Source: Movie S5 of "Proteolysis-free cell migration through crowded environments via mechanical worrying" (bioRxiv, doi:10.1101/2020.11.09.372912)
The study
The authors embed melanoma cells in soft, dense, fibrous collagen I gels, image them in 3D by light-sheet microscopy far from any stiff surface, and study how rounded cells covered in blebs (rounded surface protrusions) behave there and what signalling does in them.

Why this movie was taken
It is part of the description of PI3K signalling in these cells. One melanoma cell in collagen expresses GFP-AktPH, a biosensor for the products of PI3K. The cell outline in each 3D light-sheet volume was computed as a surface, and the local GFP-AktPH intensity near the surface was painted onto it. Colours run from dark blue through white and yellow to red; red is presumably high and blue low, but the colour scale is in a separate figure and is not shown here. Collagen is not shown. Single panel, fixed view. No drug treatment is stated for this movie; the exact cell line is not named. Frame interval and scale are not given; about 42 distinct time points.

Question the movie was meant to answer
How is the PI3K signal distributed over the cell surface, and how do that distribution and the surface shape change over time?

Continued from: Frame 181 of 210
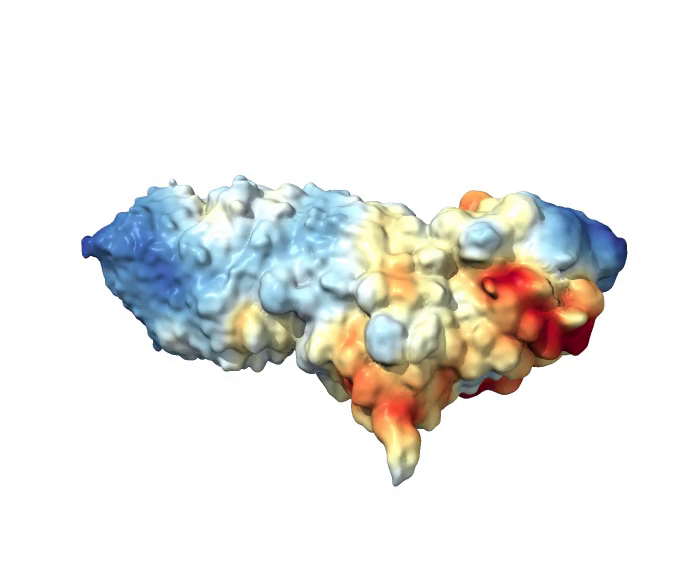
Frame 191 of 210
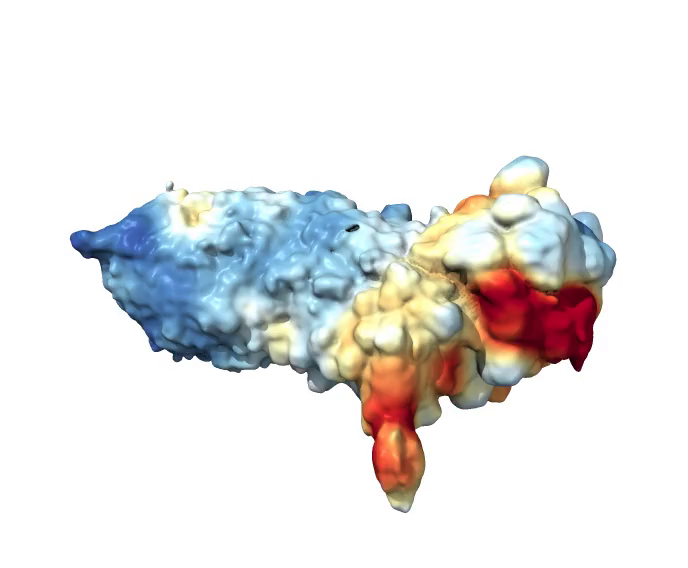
The cell raises PI3K signalling at both sites of its active end while lowering it on the adjoining mid-body, sharpening its polarity. On the original patch, GFP-AktPH is first interrupted by lower-signal blebs, then fills a broad, very high area with a ridged, pointed lower corner. Bleb loss may help, but the already exposed core also brightens, so PI3K activity probably rises. Low to intermediate blebs crowd its upper and lower borders, and a large one rises from the shoulder, so the edge of the patch may partly reflect new membrane with little PIP3.

The lower lobe's projection lengthens in both steps and thickens. High signal begins at its base and then covers most of the shaft, leaving a lower tip. Elongation therefore can accompany rising as well as falling signal, and this order suggests PIP3 spreading or being made in membrane already extended.

The tapered tip also extends slightly while staying lowest, so protrusion there needs no strong local signal.

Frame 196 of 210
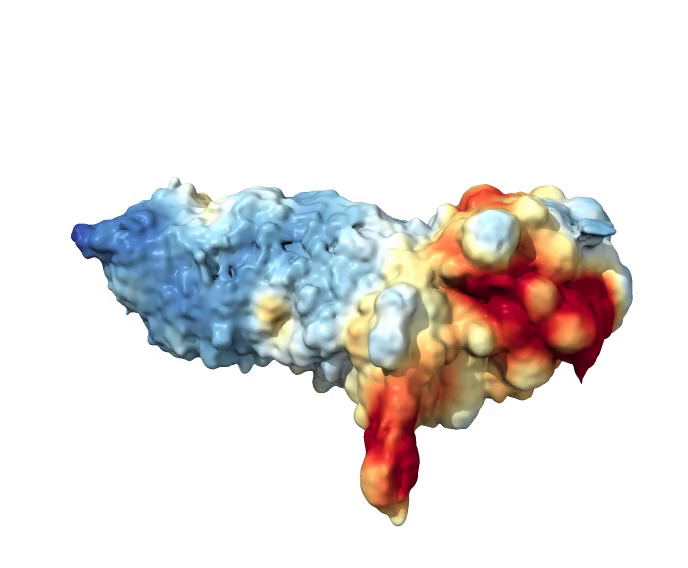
The cell extends its PI3K-active patch up toward the cleft and shoulder while a new set of blebs grows on it. Last time, broad low-signal blebs covered the patch's upper border; now most have gone or shrunk, and the membrane there has high to very high GFP-AktPH. This supports my suggestion that blebs partly set the apparent edge, although PI3K activity may also have risen.

Several rounded blebs now stand on the previously smooth patch, so all of these formed within this step. Their tips are intermediate to moderately high, whereas a large bleb on the shoulder and another on the lower lobe's base are low. Blebs arising from the strongest membrane may start with more PIP3 or fill faster, so local supply, rather than bleb age alone, probably sets how bright a bleb becomes.

The lobe's projection reaches slightly further as very high signal spreads along its shaft, while its tip stays lower, again fitting signal catching up with extended membrane. The strong underside area eases to intermediate, while the small focus on the mid-body's lower flank returns to intermediate or a little above. The tapered end stays lowest.

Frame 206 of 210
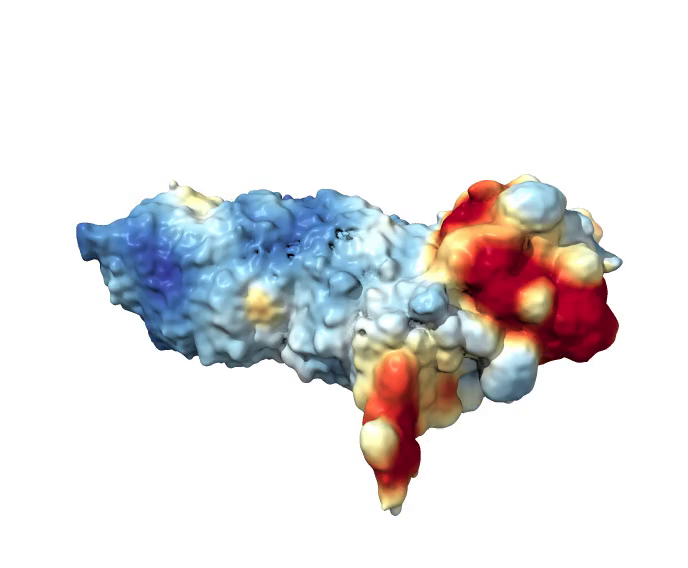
The cell isolates its two main PI3K-active sites as signalling falls in the cleft between them. On the original patch, GFP-AktPH first becomes almost continuous and very high as the rounded blebs there disappear, then stays high around one new bleb with a lower tip, so the strong signal outlasts another bleb set. The upper-shoulder band strengthens in the last step, while the pointed lower corner rounds off.

In the cleft, moderately high membrane gives way to low or intermediate blebs, and a large low one bulges at the patch's lower border. New membrane with little PIP3 explains part of this, but signal also falls on the adjoining mid-body, so PIP3 production has probably dropped or its removal increased. On the underside beside the lobe, a strong area brightens again and then shrinks to a spot.

The lower lobe's base is briefly covered by intermediate blebs, then regains high signal along its shaft, where one large intermediate bleb stands out. Its reach first gains almost nothing and then draws back slightly, so the recent elongation stops despite strong signalling. The small focus on the mid-body's lower flank persists. The tapered end stays low, with its minimum now just behind the tip.

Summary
The melanoma cell keeps PI3K signalling polarised while its blebs turn over. GFP-AktPH binds PI3K's lipid products. It stays strongest at the broad, blebby end and low at the tapered end throughout (frames 1–206). The broad end has two main active sites. The original patch is strong early (1–91), with dips (31–41, 66), fragments (by 111), refills (126), fades (131–156), returns (166) and remains strong to 206. The lower lobe first brightens at 31, is strong at 46–76, weak at 81–91, strong at 116–166, drops by 171–181 and recovers from 191. The sites sometimes join through the cleft (56–61, nearly at 126) and are separate at 206. Small weaker foci also exist: one in a groove on the tapered end's upper edge for much of the movie, and one on the mid-body's lower flank from about 161.

Nearly all blebs are replaced between neighbouring time points, often with tips lower than their bases. The lobe ends as a longer, narrower projection, furthest out at 201, and the tapered tip also extends (131–191). Sustained local PI3K activity balanced by lipid removal probably maintains the domains; bleb expansion and retraction probably reshape their apparent edges.

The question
The movie answers the question partly. It clearly shows a polarised, patchy distribution on the visible surface: high at the blebby end, low at the tapered end (1, 61, 81, 206). Patches change strength and extent but recur in the same regions. Across the active end the signal pattern at neighbouring time points correlates at about 0.6, and at about 0.4 even 20 time points apart, whereas the fine bleb relief matches the next time point no better than one 24 later. The signal's relation to shape is loose: the lobe elongates with falling signal by 181 and with rising signal by 191, gains little reach while strong at 131–166, and the tapered tip extends while very low.

The movie cannot show whether PI3K drives protrusion, because nothing is perturbed. In the study's inhibitor movie, another melanoma cell's strong patch shrinks over about 10 minutes after drug addition, and the authors report smaller blebs but not fewer, which fits low-signal blebs here. One cell, one view, no time scale or colour scale, and no membrane or cytosolic control limit rates and absolute levels.

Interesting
1. Many blebs are lower than the membrane beneath them (61, 81, 206). New membrane may acquire PIP3 late, or expansion may dilute it. In confined melanoma cells, PI3K activity also falls from the rear to the tip of the much larger leader blebs [PMC13364714]. The pattern here is clear; the cause is uncertain, since thin protrusions also hold less probe and single blebs cannot be followed at this interval. Faster imaging with a membrane marker and a non-binding AktPH mutant would test this.

2. The two active sites are neither locked together nor clearly independent. Over the movie they tend to alternate (levels correlate at about −0.5; 81–91, 131–156), yet their step-to-step changes are not detectably linked and both can be strong (46–71, 126, 206). Weak competition over locally self-reinforcing sites is possible, but two slow signals in one cell could align by chance. Correlating sites in many cells and locally activating PI3K with light at one site would test it.

3. The lobe became a long projection, with signal first at its base and then along the shaft (181–201). PIP3 may follow extension and stabilise it, or collagen may guide both. Confidence is low, because the projection draws back at 206 while still strong. Imaging collagen and actin, with acute PI3K inhibition, could separate these.

